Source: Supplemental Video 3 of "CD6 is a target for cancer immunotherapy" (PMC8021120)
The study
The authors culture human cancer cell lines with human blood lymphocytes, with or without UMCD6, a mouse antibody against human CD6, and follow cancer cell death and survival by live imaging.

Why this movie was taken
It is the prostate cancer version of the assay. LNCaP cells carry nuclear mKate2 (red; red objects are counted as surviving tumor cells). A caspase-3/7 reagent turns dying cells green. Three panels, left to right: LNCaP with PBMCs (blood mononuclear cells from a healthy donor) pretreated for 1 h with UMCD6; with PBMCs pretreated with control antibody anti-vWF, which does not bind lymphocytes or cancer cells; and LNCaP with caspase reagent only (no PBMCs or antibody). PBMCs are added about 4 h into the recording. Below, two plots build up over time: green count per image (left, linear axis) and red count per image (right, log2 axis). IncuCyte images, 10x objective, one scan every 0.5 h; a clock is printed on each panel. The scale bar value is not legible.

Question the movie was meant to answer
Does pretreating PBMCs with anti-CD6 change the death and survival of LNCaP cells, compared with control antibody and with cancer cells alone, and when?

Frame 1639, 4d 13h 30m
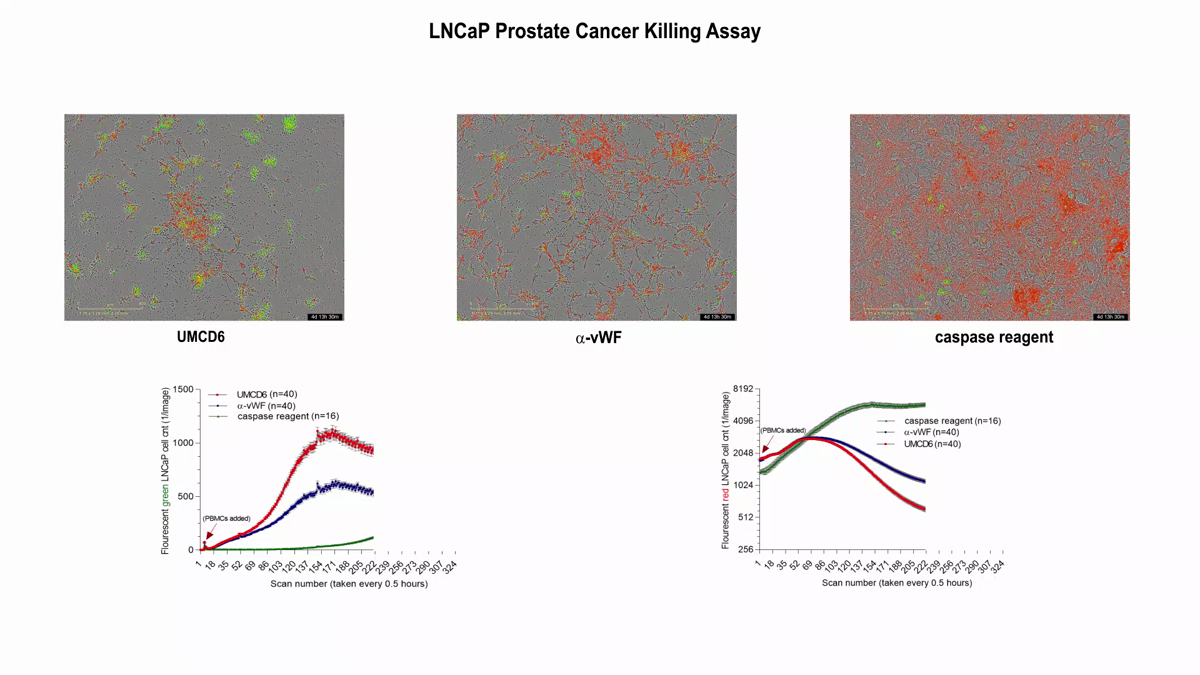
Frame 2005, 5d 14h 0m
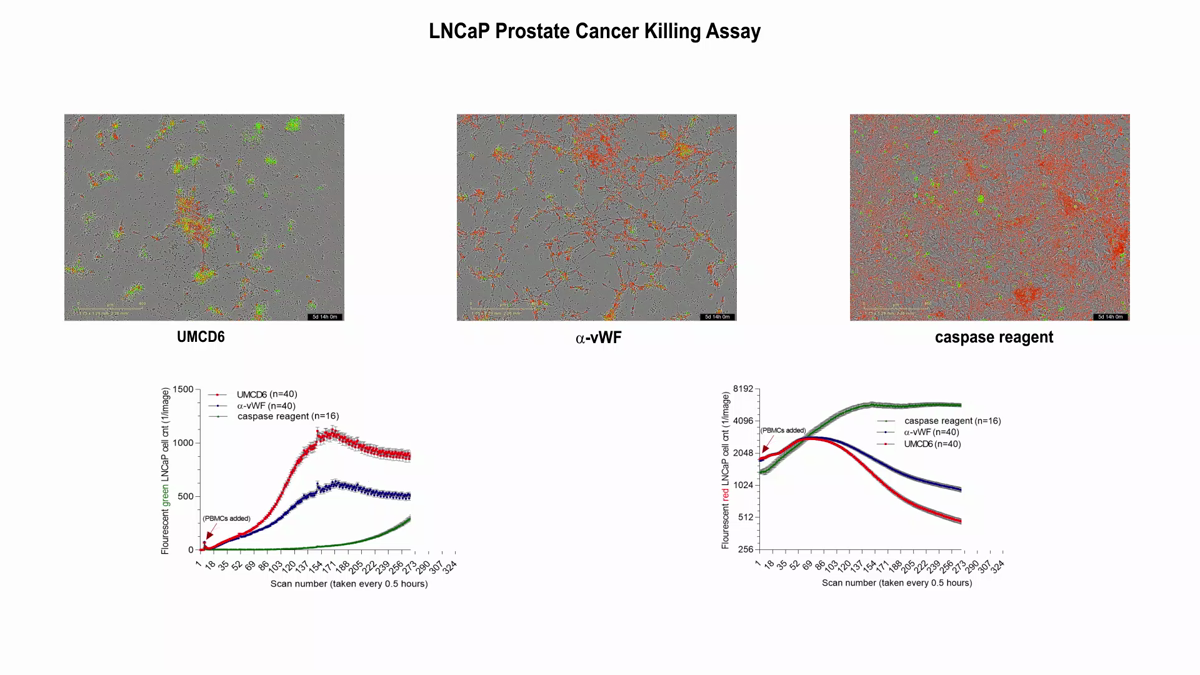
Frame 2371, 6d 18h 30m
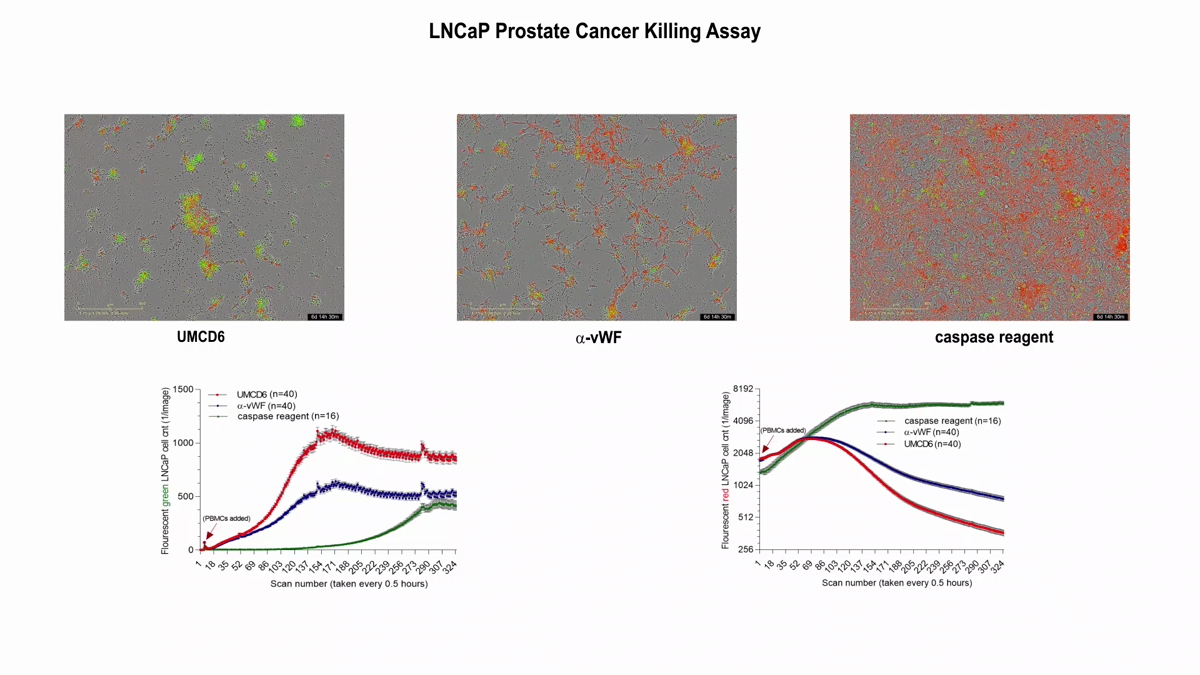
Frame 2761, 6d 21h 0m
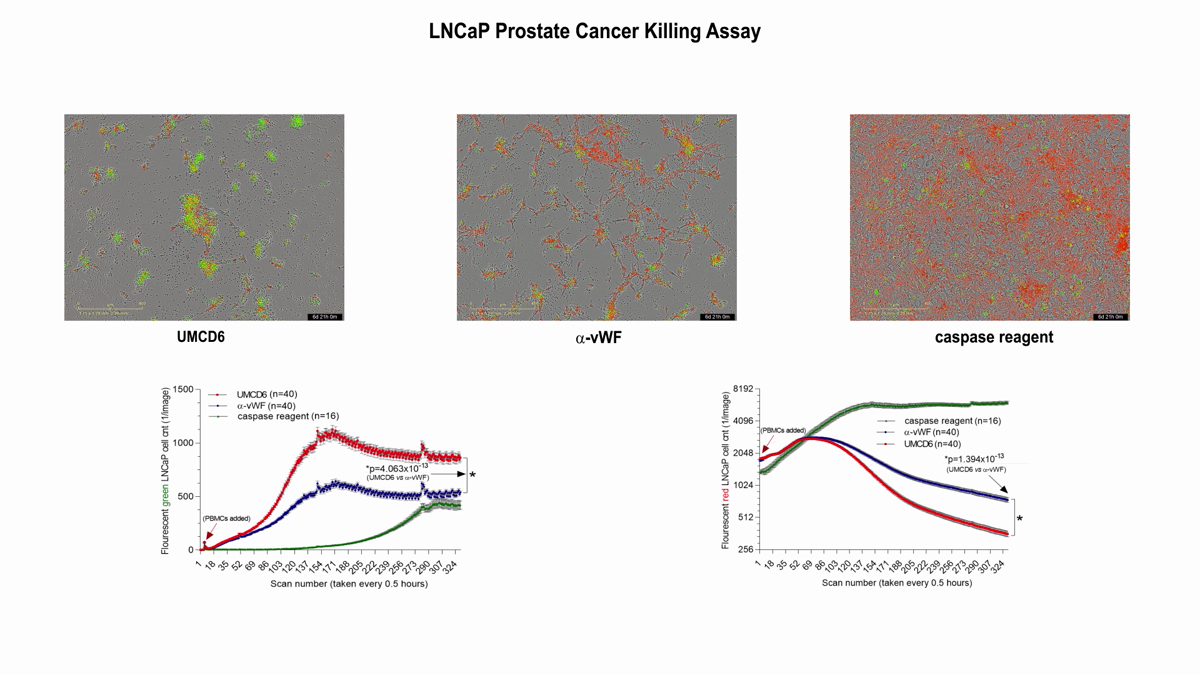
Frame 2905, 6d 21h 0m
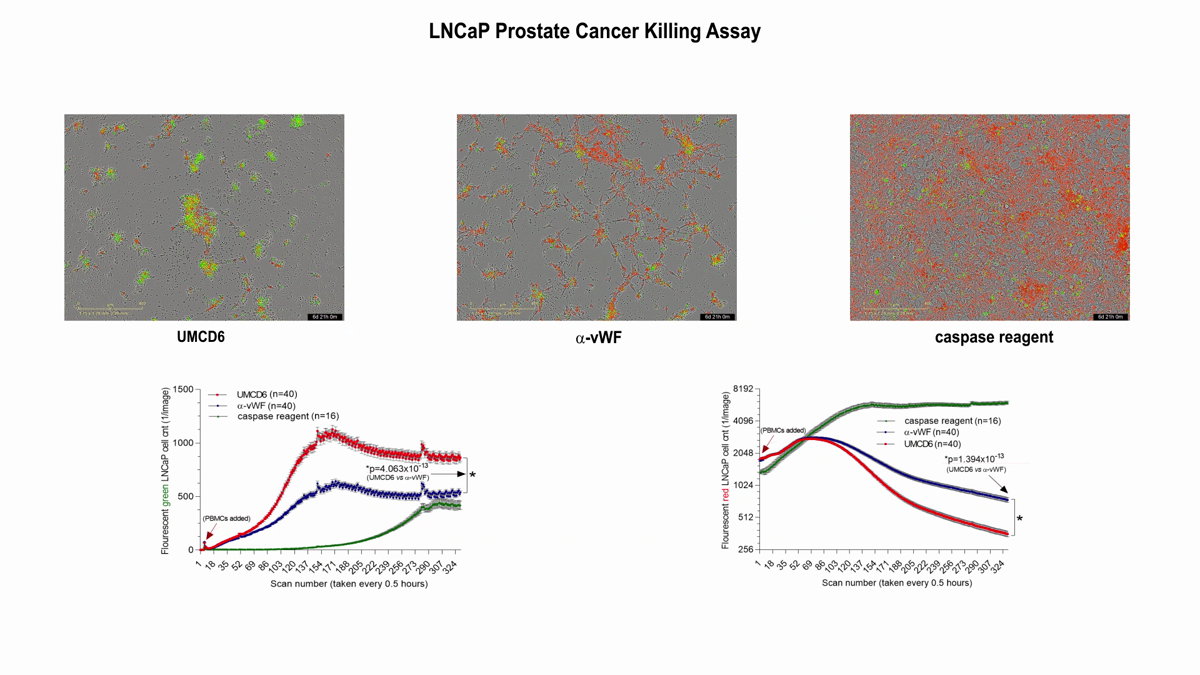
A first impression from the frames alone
Late caspase count is too high and too flat to be explained by the LNCaP cells still being lost. Seen: late in the movie the UMCD6 caspase count holds near 870-880 per image, while mKate2 objects fall only from about 470 to 360 over roughly 30 h. The apoptotic count is therefore more than twice the survivor count and barely sags. In the cancer-only field, an isolated caspase-positive spot seems to stay visible from about 11.5 h to 33.5 h and then almost disappear, suggesting a signal lifetime of roughly a day. Inference: with such a lifetime, a few LNCaP deaths per hour could not sustain about 870 objects. Either corpses in co-culture last far longer, clumps fragment into several objects, or many late objects are dying PBMCs. The axis labels every object as LNCaP.

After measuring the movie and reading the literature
Some dead cancer-cell clumps glow for days
The late, flat death count is probably in good part a store of cancer cells that died days earlier and still glow in clumps, but cells newly dying in the clumps add to it and the share from dead blood cells could not be measured.

What cannot be tested comes first. The movie has no PBMC label and no PBMC-only well, and single corpses in clumps are not resolved. The source of each late caspase object therefore stays undecided.

The observation is right. In the UMCD6 wells the caspase count is 869 per image at 138 h and 862 at the end, while mKate2 counts fall from 447 to 360, a net loss of 3.5 per hour. Fig. 2E/F plots the same curves. In the control antibody wells green is also flat but stays below red.

The puzzle depends on a signal lifetime of about a day, taken from one patch in the cancer-only field that lasts from 6.5 to 33.5 h. That value does not hold throughout the UMCD6 field. One isolated clump forms from red cells, loses its red by about 77 h, and is still green at the end with about half its peak. Of 25 green blobs with no red around them at 95 h, 14 can be linked to the end and 11 keep at least half their signal. For all blobs it is 50 of 67, against 30% for shifted masks.

The totals also allow it: about 2,430 LNCaP per image are lost, 2.8 times the late green count. A simple model needs a lifetime of about 85-106 h; a one-day lifetime leaves at most 273 objects. The model assumes that LNCaP is the source, so it shows consistency, not proof.

Several measurements pull the other way. Eleven of the 25 red-free blobs are lost. Half of all blobs (34 of 67) gain signal, so new deaths or new arrivals add to the stock; the large central clump visibly goes from red to green late. Tracing red-free blobs back finds earlier red in 15 of 25, hardly above the chance rate of 45 of 100; from 80 h it is 24 of 31 against 59 of 124.

PBMCs remain a rival. Free ones rarely glow (3 small green specks against 424 dark ones at 160 h), but those inside clumps cannot be judged, and the 100 um2 filter may not exclude aggregates (inference).

My reading, at about 55%: a mix dominated by long-lived LNCaP signal plus continuing death in clumps. Dying effector cells as a contaminant, and overlap counting as remedy, are already in print (PMC12095279). The other two movies end too early to test a plateau. The practical lesson is ordinary: a late caspase count in this assay is a stock, not a killing rate.

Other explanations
(a) Dying PBMCs in clumps supply most of the plateau (about 20%; a minor share is likely). For: only 19% of late UMCD6 green pixels overlap red; 6 of 25 red-free blobs gain signal; a size filter cannot remove aggregates (inference). Against: away from red, 3 small green specks against 424 dark single specks at 160 h; several large clumps are seen to form from red strands. Absence of red does not prove PBMC, since dying LNCaP lose red. (b) Ongoing LNCaP death, with survivors dividing, is the main source (about 20%). For: the large central clump goes from red to green between frames 1826 and 2761 and 34 of 67 blobs gain signal. Against: even with division at the cancer-only rate (0.027/h), giving 14.5 deaths per h, a 24 h lifetime predicts 272, not 861. (c) Fragmentation or segmentation splits inflate the number: likely a contribution, not measurable here; as sole cause about 5%, since green area, which splitting does not alter, is also flat. (d) Rescan or focus steps: below 5%, too brief.

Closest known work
Nearest: PMC12095279 (passages opened). Same: IncuCyte caspase-3/7 killing assay; says dying effector cells can contribute to the signal and counts red/green overlap as apoptotic targets. Differs: no measurement of multi-day persistence in the passages seen. What is left as new is only a rough persistence estimate in this one LNCaP field. PMC8021120 (source, opened): same data and the size filter. PMC13511485 (passages opened): later UMCD6 assay, again a size filter against PBMC deaths. PMC10821976 (passages opened) and PMC12086168 (keyword look, no match): nothing on this. PMC7612538 (abstract only): corpse reporter in flies, general link of corpse number to clearance.

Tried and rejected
First digitisation: wrong picture scale. First blob linking (83% of 48) had no shifted control; replaced by a check, which gives a lower rate and a chance rate of about 30%. A first version of that control returned no output. Fixed masks on the 14 largest red-free blobs gave mixed results, with most losing more than half by 160 h, partly because clumps move. A clump with no red history at its fixed place (46,205) was seen to lie where red-containing material had moved in. Anti-vWF fits are unreliable early because its red curve is hidden. Single-cell lifetimes: not possible at about 2 pixels per cell.

